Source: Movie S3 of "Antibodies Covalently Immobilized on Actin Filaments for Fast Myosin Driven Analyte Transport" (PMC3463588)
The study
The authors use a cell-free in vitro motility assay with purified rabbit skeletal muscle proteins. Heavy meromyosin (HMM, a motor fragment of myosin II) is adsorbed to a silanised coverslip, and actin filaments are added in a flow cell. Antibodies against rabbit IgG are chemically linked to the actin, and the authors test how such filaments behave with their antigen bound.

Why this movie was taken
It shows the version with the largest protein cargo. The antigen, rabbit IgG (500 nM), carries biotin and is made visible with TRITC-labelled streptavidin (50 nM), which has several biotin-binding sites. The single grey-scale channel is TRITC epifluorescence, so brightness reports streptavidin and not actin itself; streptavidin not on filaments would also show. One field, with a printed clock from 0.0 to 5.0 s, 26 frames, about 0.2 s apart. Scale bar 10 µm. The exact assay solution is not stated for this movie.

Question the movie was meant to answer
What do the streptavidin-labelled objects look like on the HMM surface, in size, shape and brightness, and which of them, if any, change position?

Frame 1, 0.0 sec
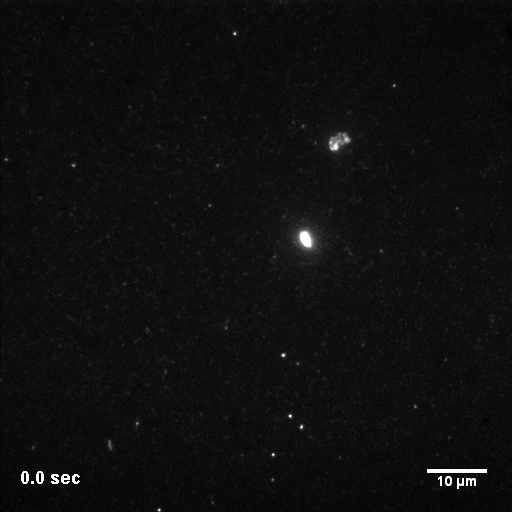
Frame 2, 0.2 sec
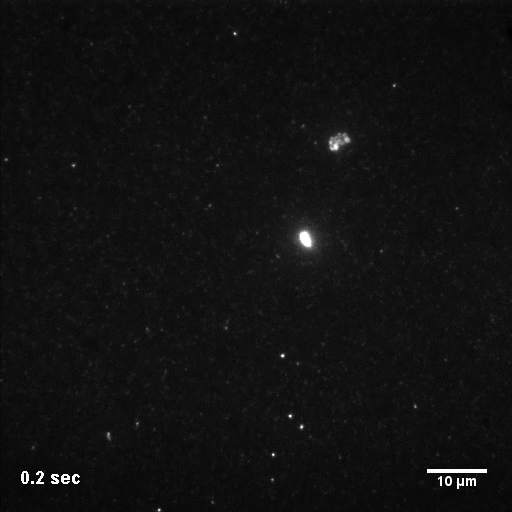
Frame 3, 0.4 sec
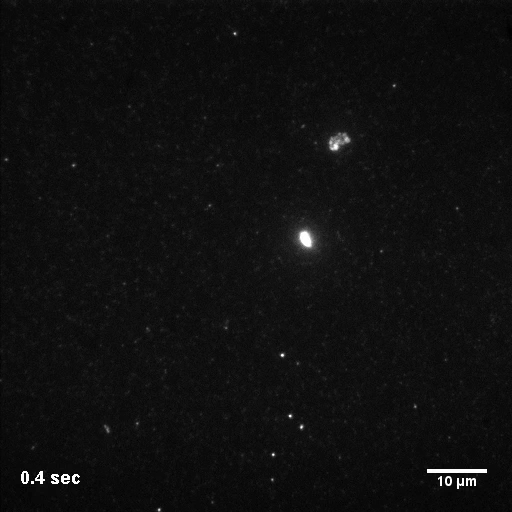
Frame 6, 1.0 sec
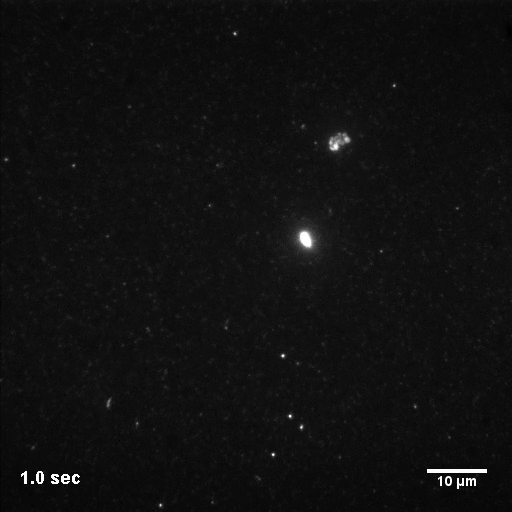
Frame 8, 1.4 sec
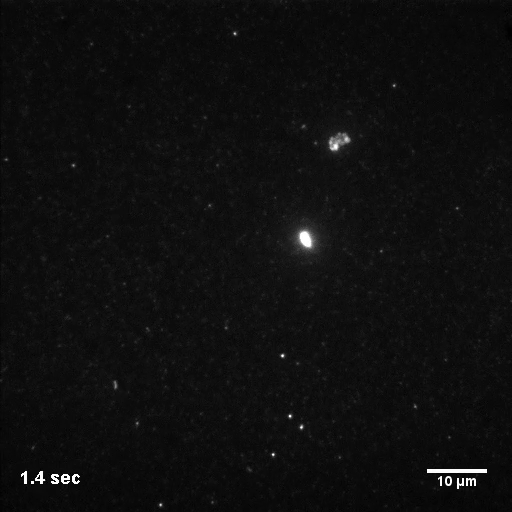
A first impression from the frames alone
The brightest mover never fully stalls, while dimmer movers are held repeatedly. Seen: the rod carries the most visible streptavidin of the movers. It glides about 38 µm along its path in 5 s at nearly 8 µm/s with no full stop. Three much dimmer filaments each collapse and nearly stop at least once (bottom: about 2.0-2.2 and 3.4-3.6 s; left-hand: 2.2-2.8 s; under the scale bar: 4.4-4.6 s), and the bottom one is often slower while moving. Inference: if multivalent streptavidin cargo were the main tether, the most loaded filament should snag most often, and this small sample goes the other way. Snags may instead depend on few engaged heads on short actin, inactive heads, or cargo placement (for example near the leading tip) rather than cargo amount. Actin length is unseen, so the rod may simply be longer.

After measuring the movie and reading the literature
Brightest filament's smooth run: no evidence beyond chance
The brightest streptavidin-labelled filament glided 38 µm without stopping while three dimmer ones were held, but two of the five tracked dimmer filaments did not stop either, so this five-second clip does not show that brightness and stalling are linked.

The movie shows streptavidin-labelled antigen riding on actin filaments driven by myosin fragments. The first reader saw the brightest rod glide freely while three dimmer filaments were held, and suggested that cargo amount may not be what snags filaments. Two tests that claim needs, actin length per filament and bare actin on the same surface, cannot be run here, so the cause of the holds stays untested.

What is seen is mostly right. The field is stable with no repeated frames. The rod travels 38.4 µm in 5 s, and no step falls below 5.4 µm/s. The bottom, left-hand and under-scale-bar filaments compact and slow almost to rest at the times stated. The bottom one also begins the movie held.

The contrast depends on which dim filaments are counted. Three of five trackable dim filaments are held and two are not. One of those two has a sixth of the rod's signal and runs 33.5 µm through the whole movie; the other was followed for only 1.2 s. Only one filament is held repeatedly, and it is the brightest of the dim ones. Across six filaments, hold rate does not fall with brightness (Spearman +0.27). From the dim filaments' rate, a hold-free run as long as the rod's has a chance of 0.13-0.25, or 0.40 without the hold-prone bottom filament. The rod also slows and shortens in its last frame, so a hold may have been cut off.

Holds are not special to streptavidin: filaments in Movies S1 and S2 also arrive, compact or become pinned, and leave. Automatic counts there include rings and crossings and are upper bounds. Those filaments carry antibody, so they are not bare controls and cargo-related holding is not excluded.

The rod's visible length, 1.6 µm, is close to that of the dim movers, so its brightness reflects label density. The legend presents bright complexes as filaments aggregated through streptavidin. The rod may be a small bundle with more motors engaged; actin is unseen, so this is inference.

The source paper already reports that its most antigen-loaded filaments run over 100 µm at near-normal speed with temporary stops, and that speed does not significantly depend on load. The group's 2013 paper counted streptavidin directly: smooth speed hardly changed, stationary filaments increased and temporary stops became commoner with load, weakly up to about 50 per µm. That trend is opposite to the reader's hint.

Conclusion: the tracks are real, the selection is incomplete, and the inference against cargo as a tether is unsupported. Fast transport under heavy load with occasional halts is already in print.

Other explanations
(1) Cargo promotes stalls, and the rod was lucky or truncated (about 30%, can coexist with the above). For: bottom is the brightest dim filament and stalls most (rank correlation +0.82 in five, P 0.07); the rod slows and compacts in its last frame; later work reports more temporary stops with load. Against: the rod itself; a pattern carried by one filament.
(2) The rod is a small bundle cross-linked by streptavidin, brighter and propelled by more heads. For: legend of Movie S3, bright complexes as evidence of aggregation; about 6 times the signal of top or left at nearly equal visible length, 1.63 vs about 1.5 µm. Against: actin unseen; dense label on one short filament fits too. About 40% for the brightness, about 10% as the cause of the smooth run.
(3) Rod simply longer: visible labelled part is not longer; unlabelled actin could extend beyond. About 10%.
(4) Fixed fluorescent sticky sites: 2 of 6 hold sites (including the rim object) lie above the 95th percentile of static signal, 4 of 6 do not. Dark dead heads not excluded.
(5) Drift, duplicate frames or saturation: excluded.

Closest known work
Nearest: PMC3578877 (opened; 2013, Transportation of Nanoscale Cargoes by Myosin Propelled Actin Filaments). Same: HMM assay, TRITC-streptavidin counted per filament; smooth velocity almost unchanged at 1-60 streptavidin/µm; average velocity including halts fell with load in one of two experiments and stationary fraction rose in both; more temporary stops with cargo, small up to about 50/µm, with blocked HMM access, non-specific interaction and trapping proposed; motile cross-linked aggregates and end-loaded filaments moving without stops noted. Differs: direct biotin link to actin, slower assay, population averages, trend opposite to the reader's hint. Left as new: nothing established, only an unquantified anecdote of one rod.
PMC3463588 (source, opened): heavily loaded filaments run far with temporary stops; cargo is Rh-rIgG.
PMC6494787 (opened, passages): non-functional heads; shortest and longest filaments moved at similar mean speeds in its speed-loss experiments.
PMC5524339 (abstract only): intermittent sliding with 0.01% strongly binding mutant myosin.

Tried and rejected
Negative brightness-stall relation: not found, Spearman +0.27 in six filaments. Static sticky spots as the general cause: 4 of 6 sites do not fit. Rod with a longer labelled segment: no. A held filament in S1 being unusually bright: no, about 350-500 against a median of 419 and maximum of 1078. Treating the S2 detector count as a hold rate: rejected after montages showed false events. Upper-left movers: too faint to track. Same chance test on the top filament, with rate from the others: 0.09, so an unloaded-looking filament is at least as 'unexpectedly' smooth as the rod, and rates probably differ between filaments. Searches on microtubules, bundles and pausing gave no closer match.

